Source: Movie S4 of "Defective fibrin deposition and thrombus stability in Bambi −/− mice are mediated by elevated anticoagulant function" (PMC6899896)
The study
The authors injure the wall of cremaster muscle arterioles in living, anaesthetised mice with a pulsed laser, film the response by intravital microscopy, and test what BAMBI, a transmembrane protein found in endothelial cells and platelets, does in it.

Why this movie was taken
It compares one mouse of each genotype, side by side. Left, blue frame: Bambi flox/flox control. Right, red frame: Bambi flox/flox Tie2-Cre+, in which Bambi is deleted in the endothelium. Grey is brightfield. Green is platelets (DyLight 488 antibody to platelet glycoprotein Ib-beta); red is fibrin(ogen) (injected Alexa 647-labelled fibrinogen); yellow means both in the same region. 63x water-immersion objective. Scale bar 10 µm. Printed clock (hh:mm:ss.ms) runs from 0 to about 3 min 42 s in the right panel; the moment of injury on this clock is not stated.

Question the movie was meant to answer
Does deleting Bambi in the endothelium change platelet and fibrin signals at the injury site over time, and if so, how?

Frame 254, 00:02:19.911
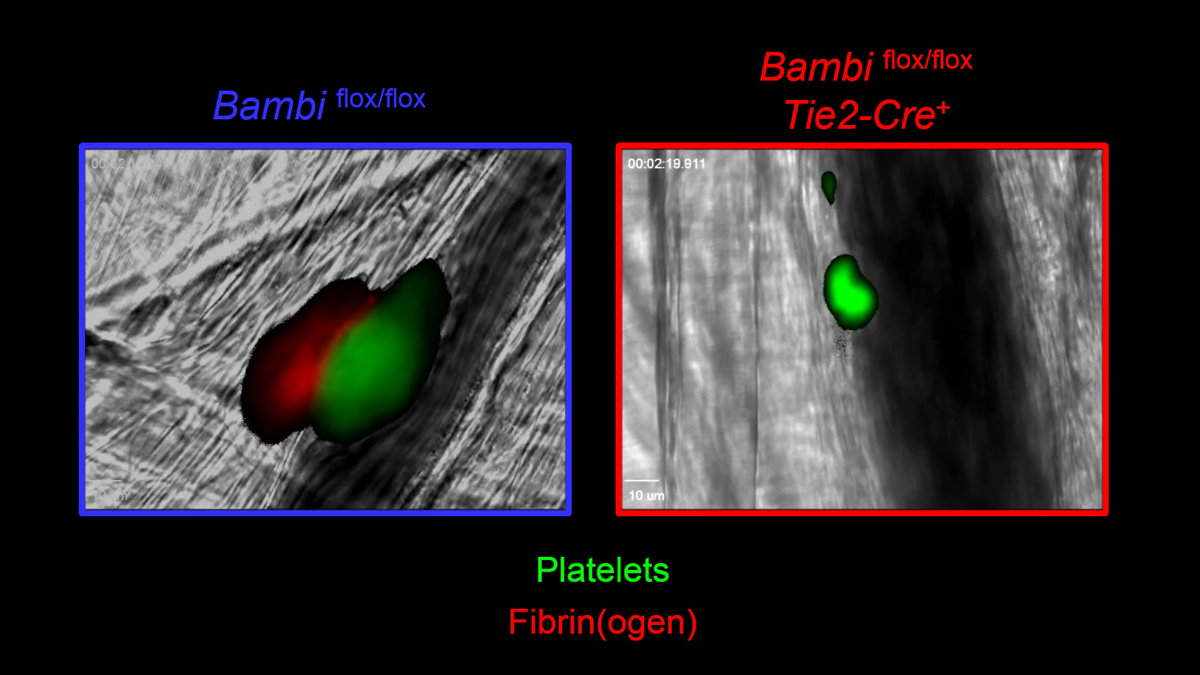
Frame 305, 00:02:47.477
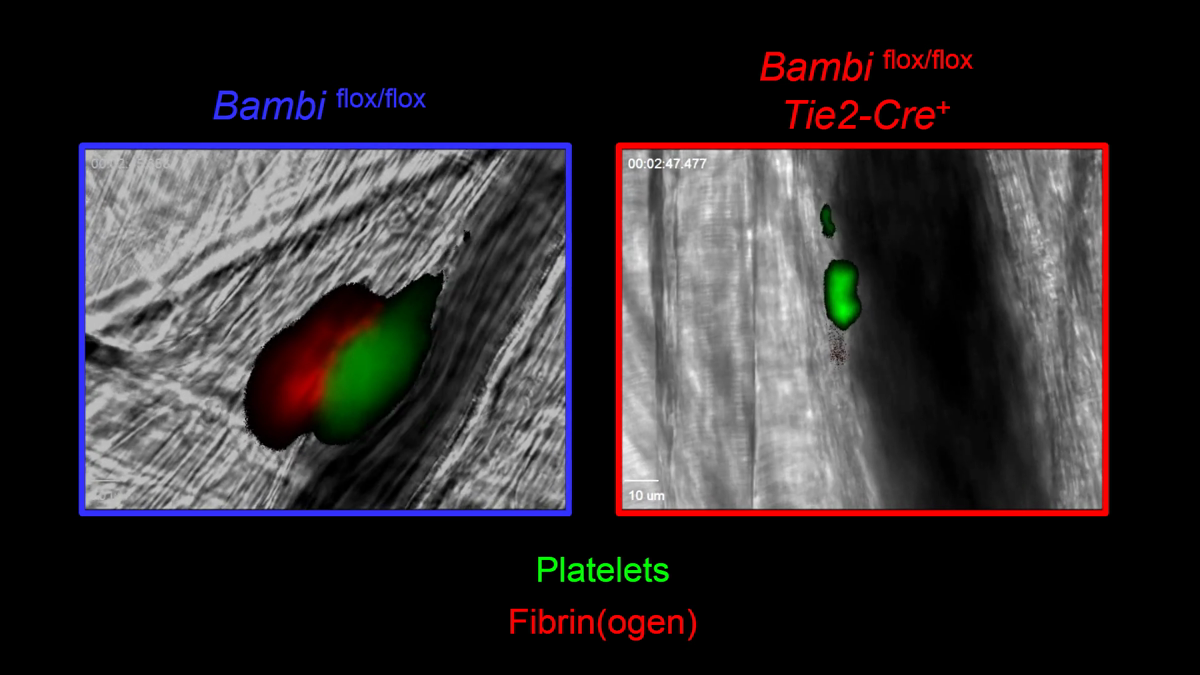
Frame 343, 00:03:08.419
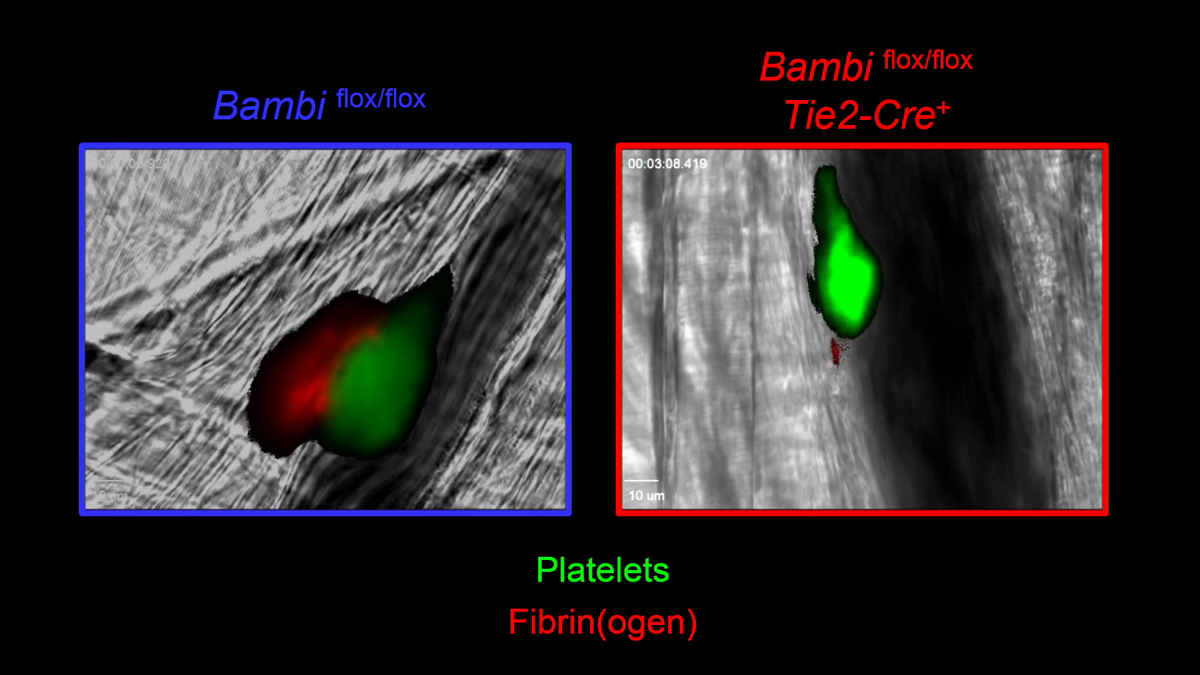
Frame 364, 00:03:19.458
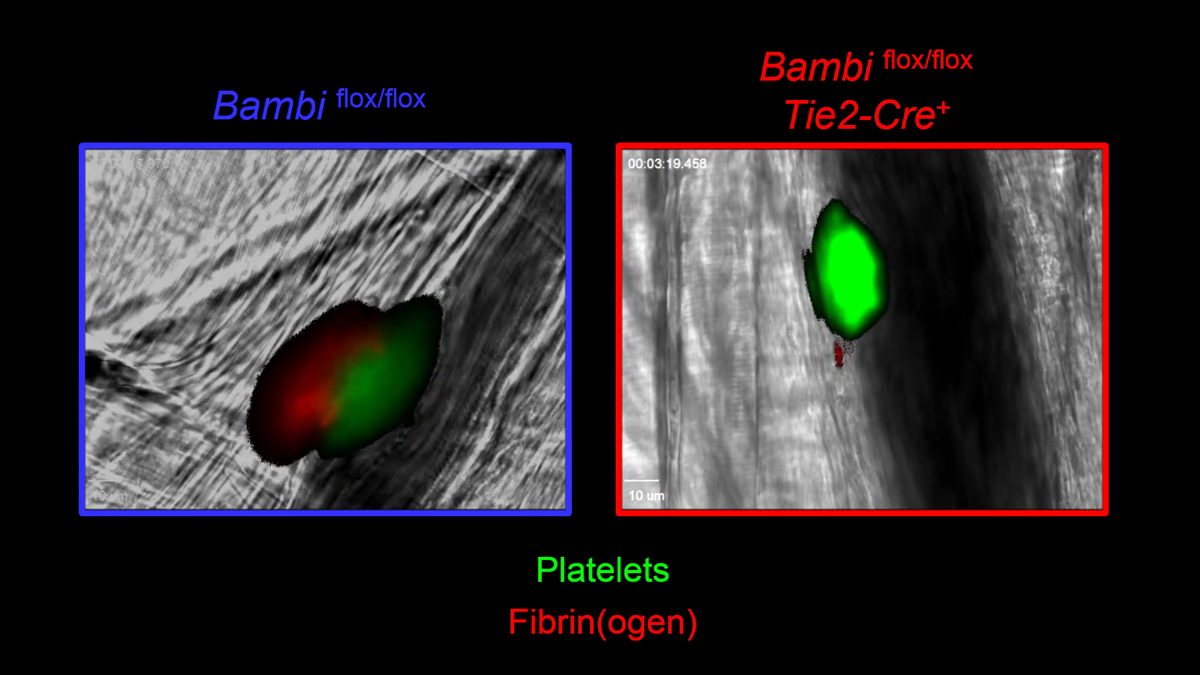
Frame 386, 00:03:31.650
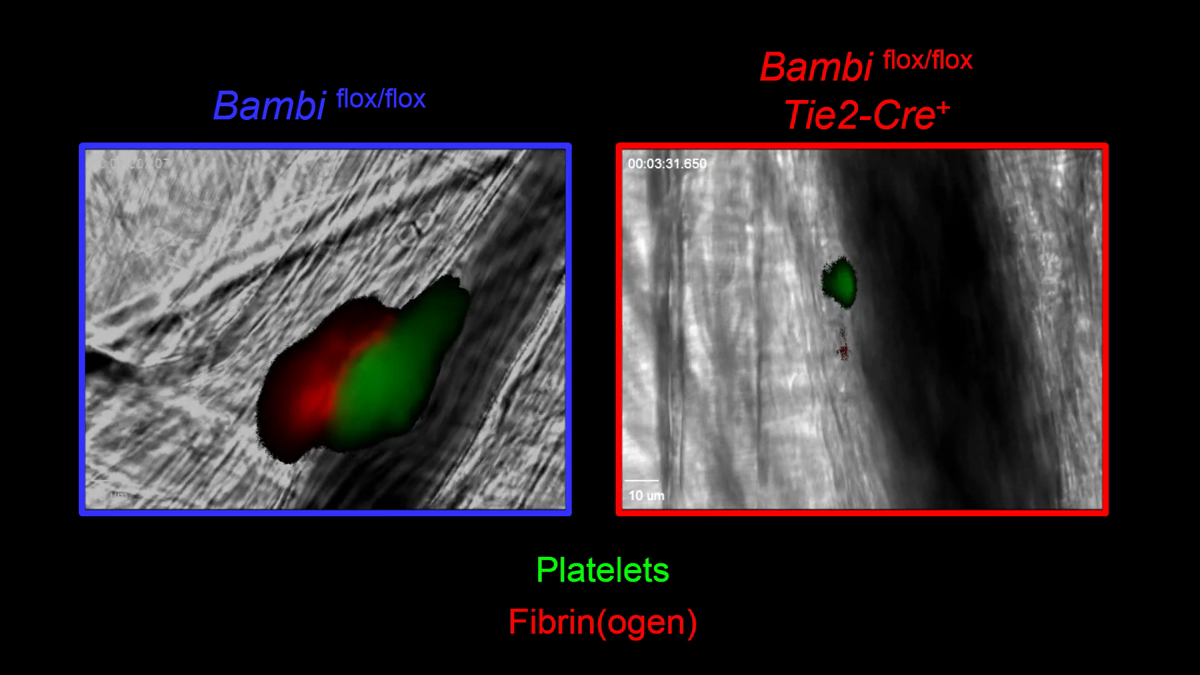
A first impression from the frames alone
Late fibrin(ogen) lies on the apparent upstream side of the platelets and does not hold them. Seen: a spot or streak of about 3-7 µm appears at the anchored end, opposite the direction in which masses stretch and leave. It stays nearly stationary when the third and fourth masses depart, with little platelet overlap. Established: flow carries soluble thrombin and activated factors downstream, so fibrin would be expected under or downstream of the platelets. Inference: the spot may mark the actual laser focus, a leak or a tissue-factor patch, while platelets accumulate in a neighbouring pocket. The clot would then be held by something other than this fibrin(ogen). Flow direction is inferred only from tails and departures.

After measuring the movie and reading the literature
Faint fibrin speck sits upstream of shedding platelets
In one mouse artery lacking BAMBI in its lining, a tiny late patch of fibrin(ogen) stays on the vessel wall just upstream of the platelet clump and barely moves when two platelet masses wash away; normal mice in the same study also show wall fibrin beside or upstream of the platelets.

The tests that would settle the mechanism cannot be run here: fibrin-specific staining, z-stacks, laser coordinates, measured flow and more deleted thrombi. What follows is one thrombus in one mouse.

The observation is real. A small red streak appears on the wall of the endothelial-deleted arteriole as the third platelet mass grows: dim specks from about frame 250, coloured pixels from 264, none before frame 240. It is about 3-9 µm long and lies wholly beyond the platelets' upstream edge in 32 of 32 sampled red frames. The gap is 2-3 µm beside a large mass and up to 15 µm as a mass leaves. In 2 of 2 large departures the streak moves less than 0.5 µm, though its red area shrinks. It is close to the display threshold, drops out at frames 305-318 and after 388, partly with focus, and platelets had earlier covered a third of the spot.

The interpretation survives only in part. Upstream fibrin is not anomalous: in wild-type S2 a fibrin streak runs upstream of the platelets from about frame 70 and later merges with them. Nor is it a rule: 4 of 9 other fibrin-bearing panels show a clear upstream offset, or 3 of 6 when only panels with a clear flow sign count. Separation from platelets is not special to deletion either: 2 of 4 wild-type S6 panels have almost no overlap, and in one of them fibrin stays put while platelets shed. The two other untreated Bambi-deficient panels have no fibrin to compare.

That this fibrin does not hold the platelets is plausible but untested. Two masses formed and left before any was visible, and no red appears in the platelet core, but fibrin below threshold or out of plane remains possible.

Best reading (about 70%): sparse fibrin(ogen) on activated or injured wall at the lesion's upstream edge, little because thrombin is low. The cause is inferred. A laser scar or leak trapping fibrinogen (25%) overlaps with it.

The paper prints the speck in Fig. 5A at 120 s without comment, plots scarce late fibrin in Fig. 5D, and says fibrin can lie away from the injury on activated endothelium. Schmaier and colleagues report wall-based phosphatidylserine proximal and distal to the laser site, with fibrin forming without platelet accumulation. What is left as new is a description of one speck through two departures.

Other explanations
1) Laser focus, leak or scar trapping labelled fibrinogen. For: immobile in tissue; platelets touched the place earlier. Against: appears about 150 frames after stable platelet accumulation starts near frame 100. Cannot be separated without laser coordinates. 0.25; overlaps the best explanation.
2) Threshold, focus or single plane hiding fibrin under the platelets. For: dropouts track focus; up to 29 unlocated two-colour px. Against: red inside the platelet core averages about 1 (99th percentile no more than 13), while other panels render overlap of 0.5-0.6. 0.15.
3) Noise, autofluorescence, compression. For: low signal, some specks in the neighbouring strip. Against: one fixed place for about 140 frames, none before. 0.03.
4) Flow runs the other way. Against: detached pieces 6:0 and tails. 0.03.

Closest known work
PMC10231993 (opened, Schmaier 2023, TMEM16E), nearest: same laser model; phosphatidylserine lies along the vessel wall, not in the platelets, extends proximal and distal to the laser site, and fibrin forms there when eptifibatide blocks platelets. Same: wall-based coagulation apart from platelets. Differs: no BAMBI, no speck followed through embolisation.
PMC6899896 (opened, source): prints this speck; says fibrin can form away from injury; silent on upstream position and gap.
PMC10231982 (not opened, abstract only): commentary.
Ivanciu 2014, Vandendries 2007, Atkinson 2010: not opened, titles only.
Left as new: only the description of one speck staying upstream through two departures in one endothelial-Bambi-deleted thrombus.

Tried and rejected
First red masks were swamped by the panel border; vertical drift in a check was unusable (zero throughout). Remeasured in a wall crop. Hidden fibrin sought inside the green core: none. Red in S5 IgG Bambi-/- proved to be constant border pixels at (170,12). My earlier idea that detachment is what sets the deleted panel apart is dropped, because 2 wild-type S6 panels also have overlap of 0.03 or less. Flow sign is ambiguous in S5 α-TM, S6 α-TM and S6 both; vessel axes were set by eye.

